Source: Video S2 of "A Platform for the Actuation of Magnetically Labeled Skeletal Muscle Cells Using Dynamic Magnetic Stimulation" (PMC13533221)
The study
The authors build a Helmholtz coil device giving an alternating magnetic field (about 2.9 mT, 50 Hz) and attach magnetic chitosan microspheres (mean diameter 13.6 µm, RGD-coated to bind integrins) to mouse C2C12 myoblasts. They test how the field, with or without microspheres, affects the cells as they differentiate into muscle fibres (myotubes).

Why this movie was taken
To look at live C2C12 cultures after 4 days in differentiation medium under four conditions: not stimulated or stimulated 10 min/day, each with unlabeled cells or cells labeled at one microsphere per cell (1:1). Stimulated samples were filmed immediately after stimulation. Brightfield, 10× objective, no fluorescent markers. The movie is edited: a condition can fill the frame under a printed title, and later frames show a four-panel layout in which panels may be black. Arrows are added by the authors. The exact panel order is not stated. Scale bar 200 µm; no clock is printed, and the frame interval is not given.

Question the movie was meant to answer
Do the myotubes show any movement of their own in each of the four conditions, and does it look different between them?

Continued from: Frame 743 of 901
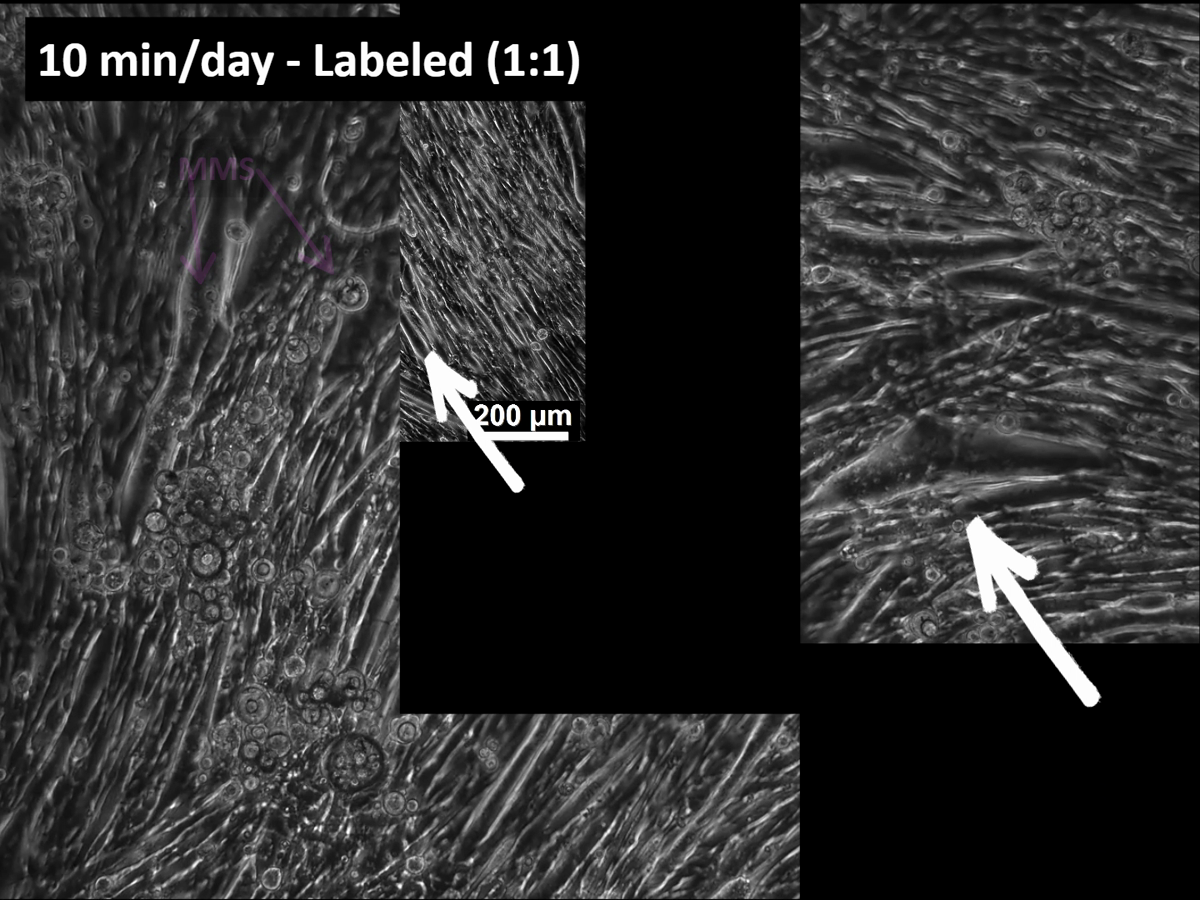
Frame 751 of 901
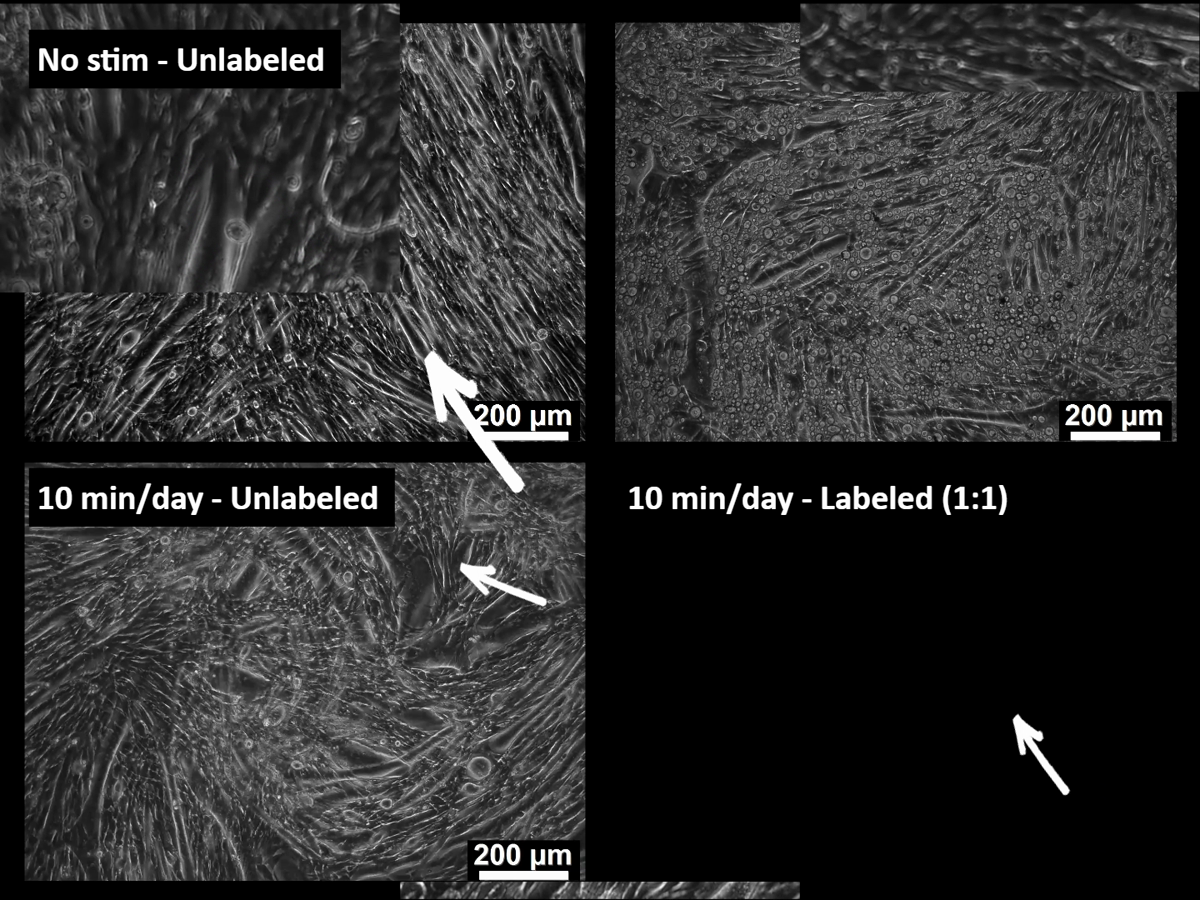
The active tube in the unstimulated, unlabeled culture relaxes over this short step: the strip of it already visible in the side-by-side view slips back by about 0.4 µm, finishing one of its small twitches. The remnants of the field-plus-microsphere layer are wiped away by editing, so its beat cannot be followed.

The side-by-side view also compares how the cells have organised themselves. The aligned cells glimpsed earlier belong to the unstimulated, unlabeled culture, as suspected; their shared orientation extends for hundreds of micrometres. The field-exposed, unlabeled cells curve around a swirl. In the unstimulated, labeled culture, microspheres carpet much of the layer, yet broad tubes and small aligned patches persist between them. The cargo may interrupt the neighbour contacts that spread alignment, or simply hide the cells beneath; with one field per condition, local seeding and crowding could also explain these differences.

The field-plus-microsphere panel is still black, so the direct comparison of movement must wait.

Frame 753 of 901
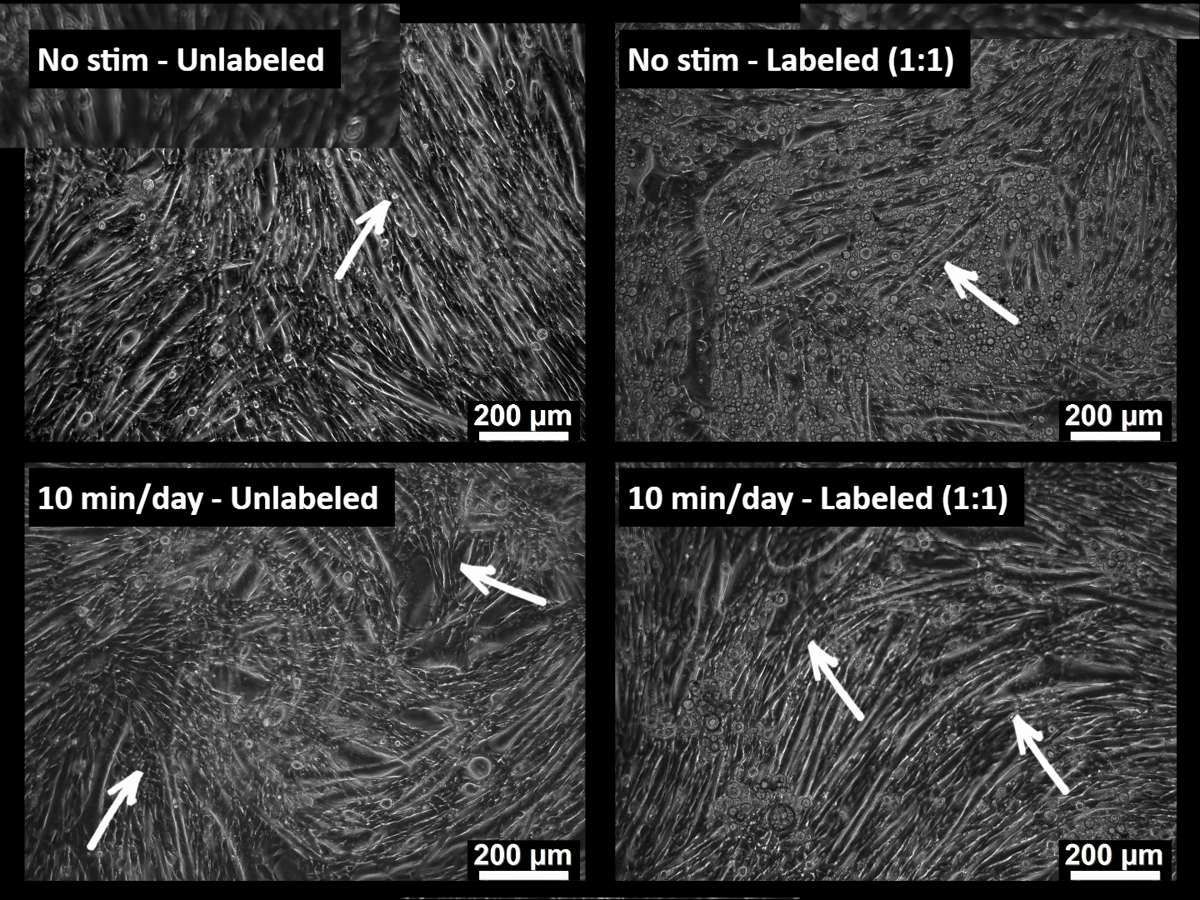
No culture completes a beat over this brief step. The tubes at the arrow in the unstimulated, labeled culture are held near the peak of a twitch, about 1 µm from rest, and the field-plus-microsphere culture appears only through editing, so its movement cannot be compared yet.

At a common scale, the two labeled cultures differ clearly despite the same nominal 1:1 dose. Microspheres carpet much of the unstimulated layer, whereas the field-exposed myotubes carry fewer, mostly in clusters, and curve together over several hundred micrometres. Sparser cargo may leave more neighbour contacts for alignment to spread. The field may have gathered or loosened weakly bound spheres, but uneven seeding, washing or choice of field could do the same.

The large arrow has given way to a smaller one elsewhere in the unlabeled, unstimulated culture, so it was left over from the previous view. Each stimulated culture carries two arrows and each unstimulated one carries one, which fits the wider spread of beating seen in the stimulated layers.

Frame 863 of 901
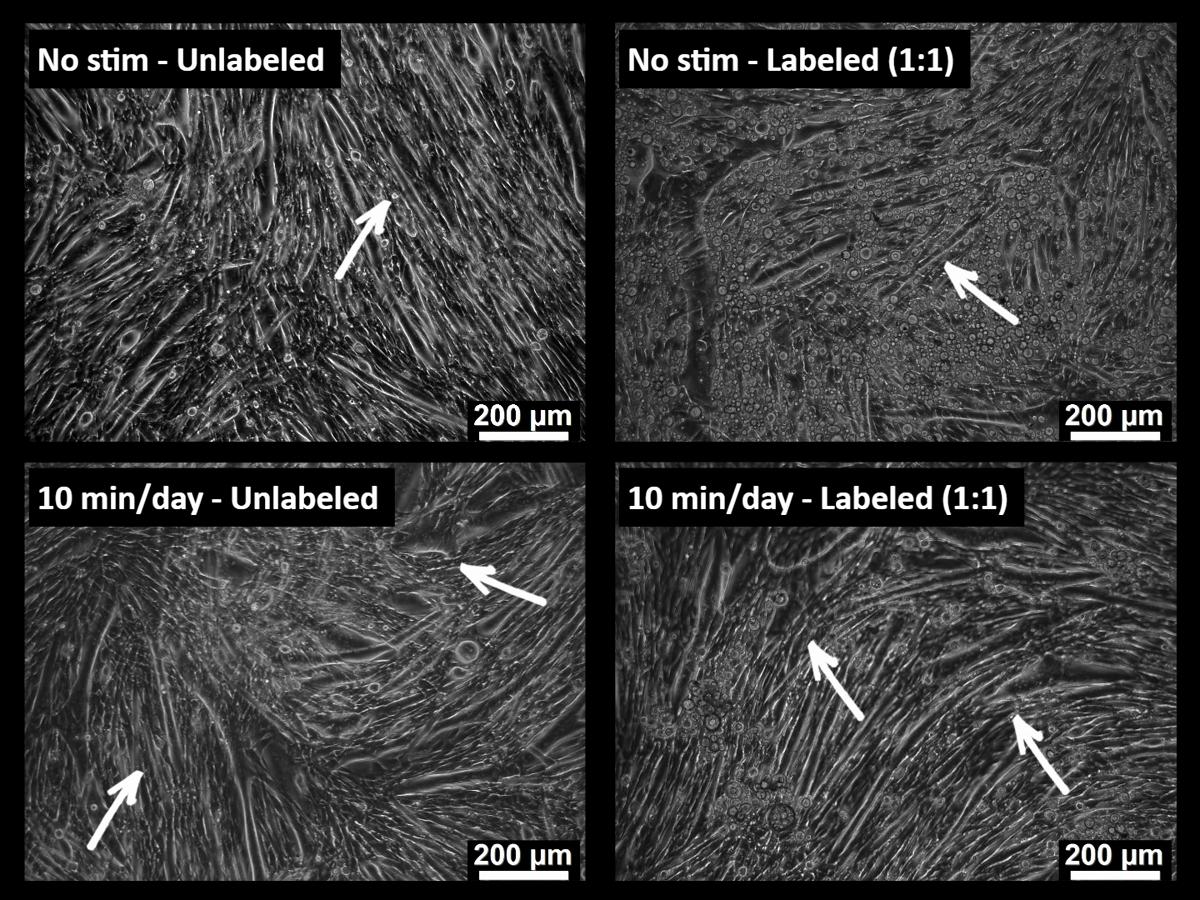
Myotubes beat in all four cultures side by side, each at its own pace: about every 17 frames in the unstimulated, unlabeled tube, 15 in the unstimulated, labeled tubes, 17 in the field-exposed, unlabeled layer and 20 with field plus microspheres. Different rhythms mean that the beats arise within each culture and not from a shared vibration. The clear contrast is in extent: in both unstimulated cultures a single narrow line of tissue moves by about 1 µm, whereas in both stimulated ones many tubes move together by 2–3 µm over several hundred micrometres. Microspheres make little visible difference in either pair, so the field, not the cargo, goes with the wider beating. Maturation or better coupling between tubes could explain it, but so could a denser patch or the authors' choice of view.

In the field-exposed, unlabeled culture, the whole layer also slides about 250 µm in surges and stops. Its large ringed body, swirl and fan focus travel together, so the field of view has moved again. Here and in the other panels the beats fall in the same order as in the full-frame views, so these are probably the same clips replayed and add no independent evidence.

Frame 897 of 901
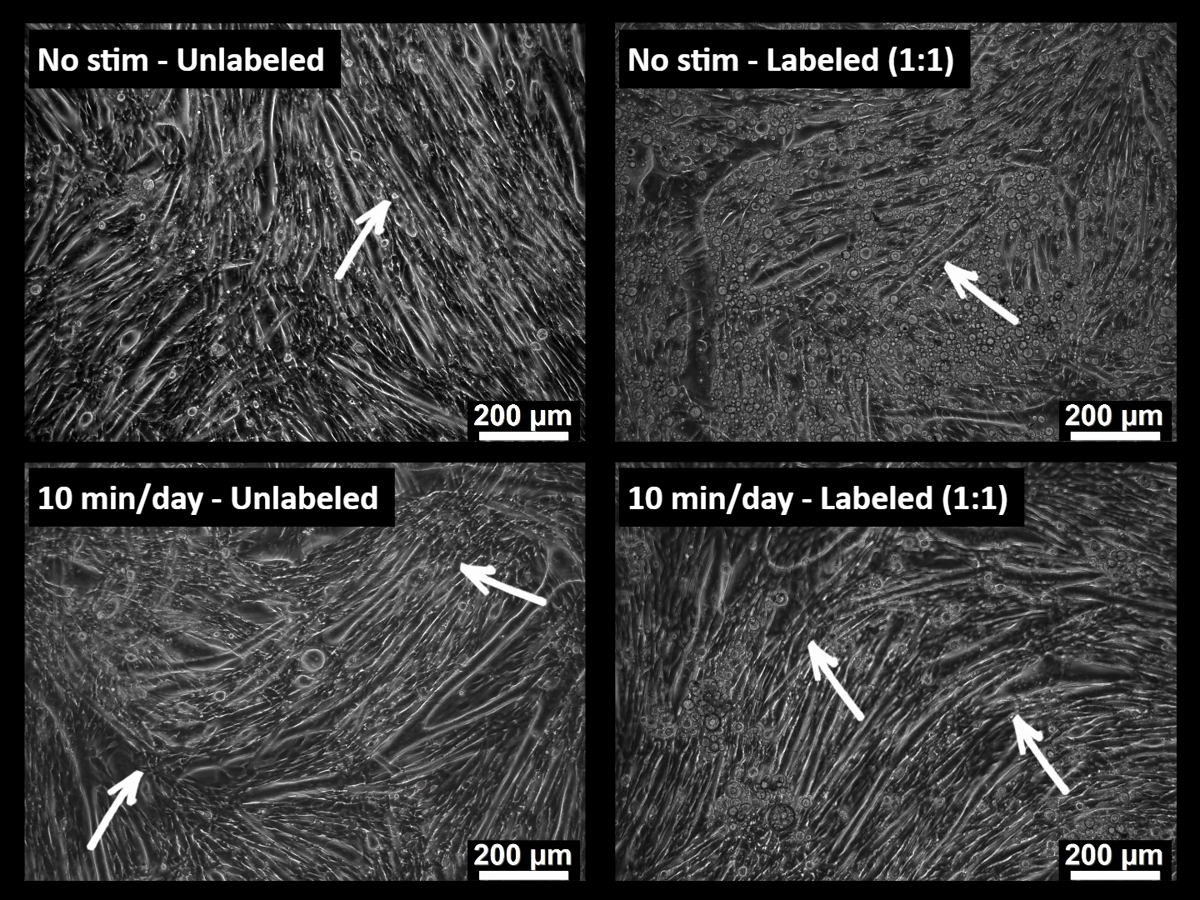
Myotubes in all four cultures go on contracting to the end of this stretch. The unstimulated tubes at each arrow give about two or three more small twitches, and the broad bundles given field plus microspheres give two larger ones, by now at familiar intervals. Amplitude neither fades nor grows, so the activity is steady pacing over the filmed time and not a response dying away visibly after stimulation, though the recording may be too short to show a slow decline.

The field-exposed, unlabeled layer slides again, about 340 µm one way, while its large ringed body, the smaller body beside it and the surrounding tubes keep their spacing. Tubes that twitch return to where they began, and this layer does not, so the field of view is moving. The forked myotube seen earlier returns in the same order, after a similar total travel, which strengthens the case for a replayed clip. Its beat cannot be read reliably at this scale while the view moves.

Differentiation, alignment and contraction have therefore gone ahead under every condition. Calcium imaging could show whether the wider beating after stimulation comes from excitation shared between tubes or from stronger tubes pulling on quiet ones.

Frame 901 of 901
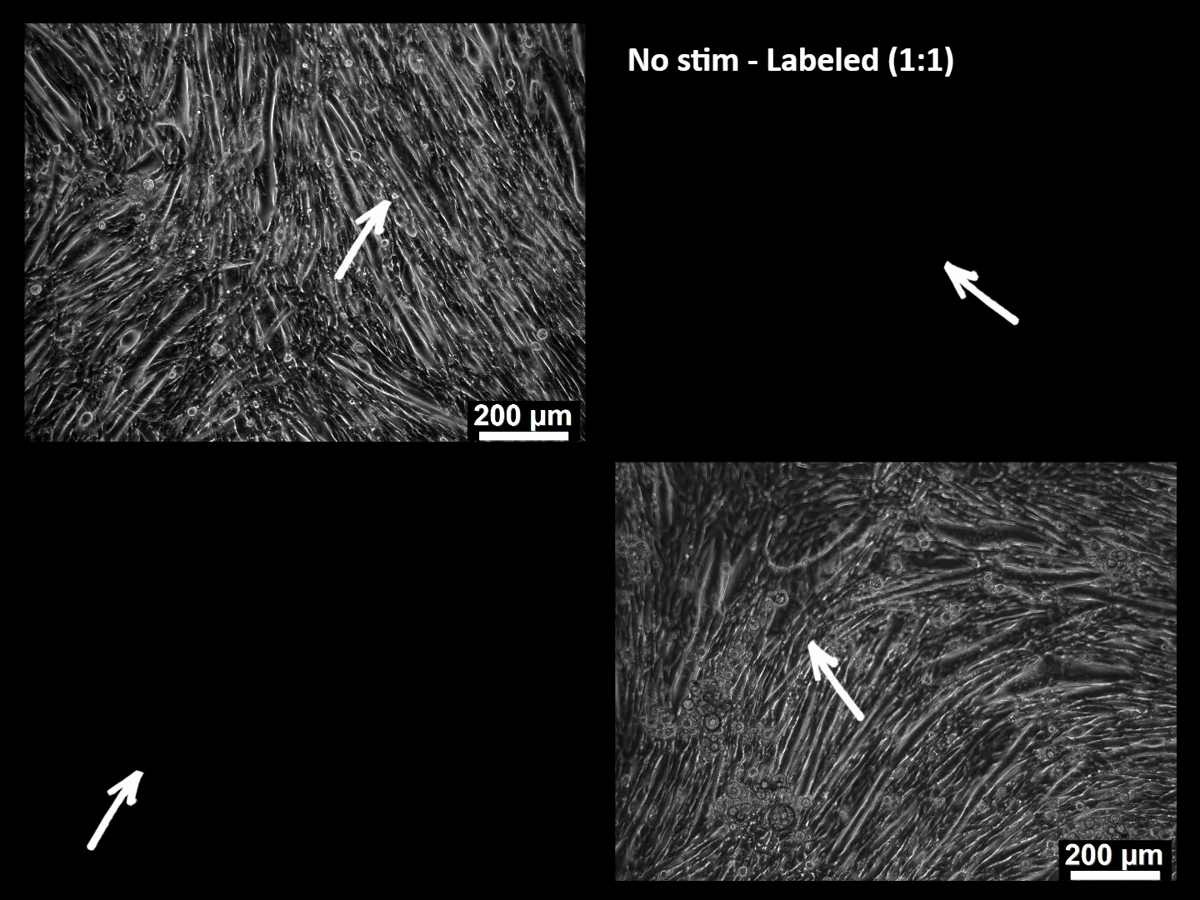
The tube in the unstimulated, unlabeled culture finishes a twitch in these last moments, starting to relax from its peak, and the bundles given field plus microspheres begin another contraction, shifting about 1 µm just before the movie stops. The two rhythms run on independently to the end. The unstimulated labeled culture and the field-exposed unlabeled one vanish abruptly because their clips end, not because their cells detach. Just before that, the field-exposed layer has nearly stopped sliding, with its large ringed body and the tubes around it at the same spacing, which again fits a moved field of view.

The movie therefore supports fusion, alignment and spontaneous, rhythmic contraction in all four conditions. Contraction is confined to about one line of tissue without stimulation and spread over many synchronous tubes after daily field exposure, with or without microspheres. Whether the field causes that difference cannot be settled from one view per condition, and neither the calcium transient nor the sarcomeres are seen directly.

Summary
C2C12 myoblasts deprived of mitogens align with their neighbours and fuse into myotubes. From other work, maturing myotubes build sarcomeres and calcium-release machinery and can then twitch without a nerve. After four days, all four cultures hold dense, aligned layers with long tubes, probably formed by fusion, although nuclei could not be counted, and all four contract rhythmically.

The unstimulated, unlabeled culture (frames 151–293) has one active line at the arrow, shortening about 2 µm over nearly 500 µm every 17 frames. In the unstimulated, labeled culture (293–443), the tubes at the arrow shorten about 2 µm over 310 µm every 15 frames, carrying nearby microspheres. In the field-exposed, unlabeled culture (443–591), many tubes move 2–3.5 µm together about every 17 frames, while the field of view is also moved. The field-plus-microsphere cells (591–743) contract in bundles by about 2–3 µm every 20 frames, in step at both arrows.

The side-by-side view (about 743–901, and also before frame 151) probably replays these clips and shows the same rhythms. Each beat rises fast and relaxes more slowly, as expected from quick calcium release and slower reuptake.

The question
Yes: myotubes move on their own in all four conditions. The movement differs in extent more than in pace. Less than about 1% of the unlabeled and about 1% of the labeled unstimulated layer moves by more than half a micrometre, against about 15% and 17% after stimulation. Peak movement is about 1–1.5 µm without stimulation and 3–3.5 µm with it. Labeling changes little in either pair, and the beat is slowest with field plus microspheres.

Still regions in three of the layers stay fixed to within about 0.1 µm, and the four rhythms differ, so vibration does not explain the beats. In the field-exposed, unlabeled layer, neighbouring tubes pull in opposite directions. The slides at 463–591 and in the replay are not contraction.

This is one view per condition, chosen by the authors, and some of the moving area is passive drag. It suggests, but does not show, that the field widens contraction. Beats per second cannot be given without the frame interval.

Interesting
First, tubes hundreds of micrometres apart beat in step in both stimulated cultures. Shared excitation through gap junctions, or mechanical pulling, could do this. In another study, 50 Hz fields up to 1 mT raised connexin 43 and sped differentiation in C2C12 cells (PMC5457768). Confidence is high for synchrony, low for mechanism; calcium imaging with and without a gap-junction blocker would test it.

Second, microspheres carpet the unstimulated layer (437) but are fewer and clustered after stimulation (713–743). The field may gather or loosen weakly bound spheres. Confidence is low, since seeding or washing could explain it. Counting bound and clustered spheres before and after the field, across replicates and with nonmagnetic spheres, would test this.

Third, in the field-exposed, unlabeled culture, strong pulls occur near places where cell orientations converge or swirl (513–545). In primary myoblasts, fusion gathers near comet-shaped alignment defects under compressive stress (PMC13594122). Confidence is low to moderate that the same holds here. Tracking orientation and fusion from seeding onward, with and without myosin inhibition, could separate cause from consequence.

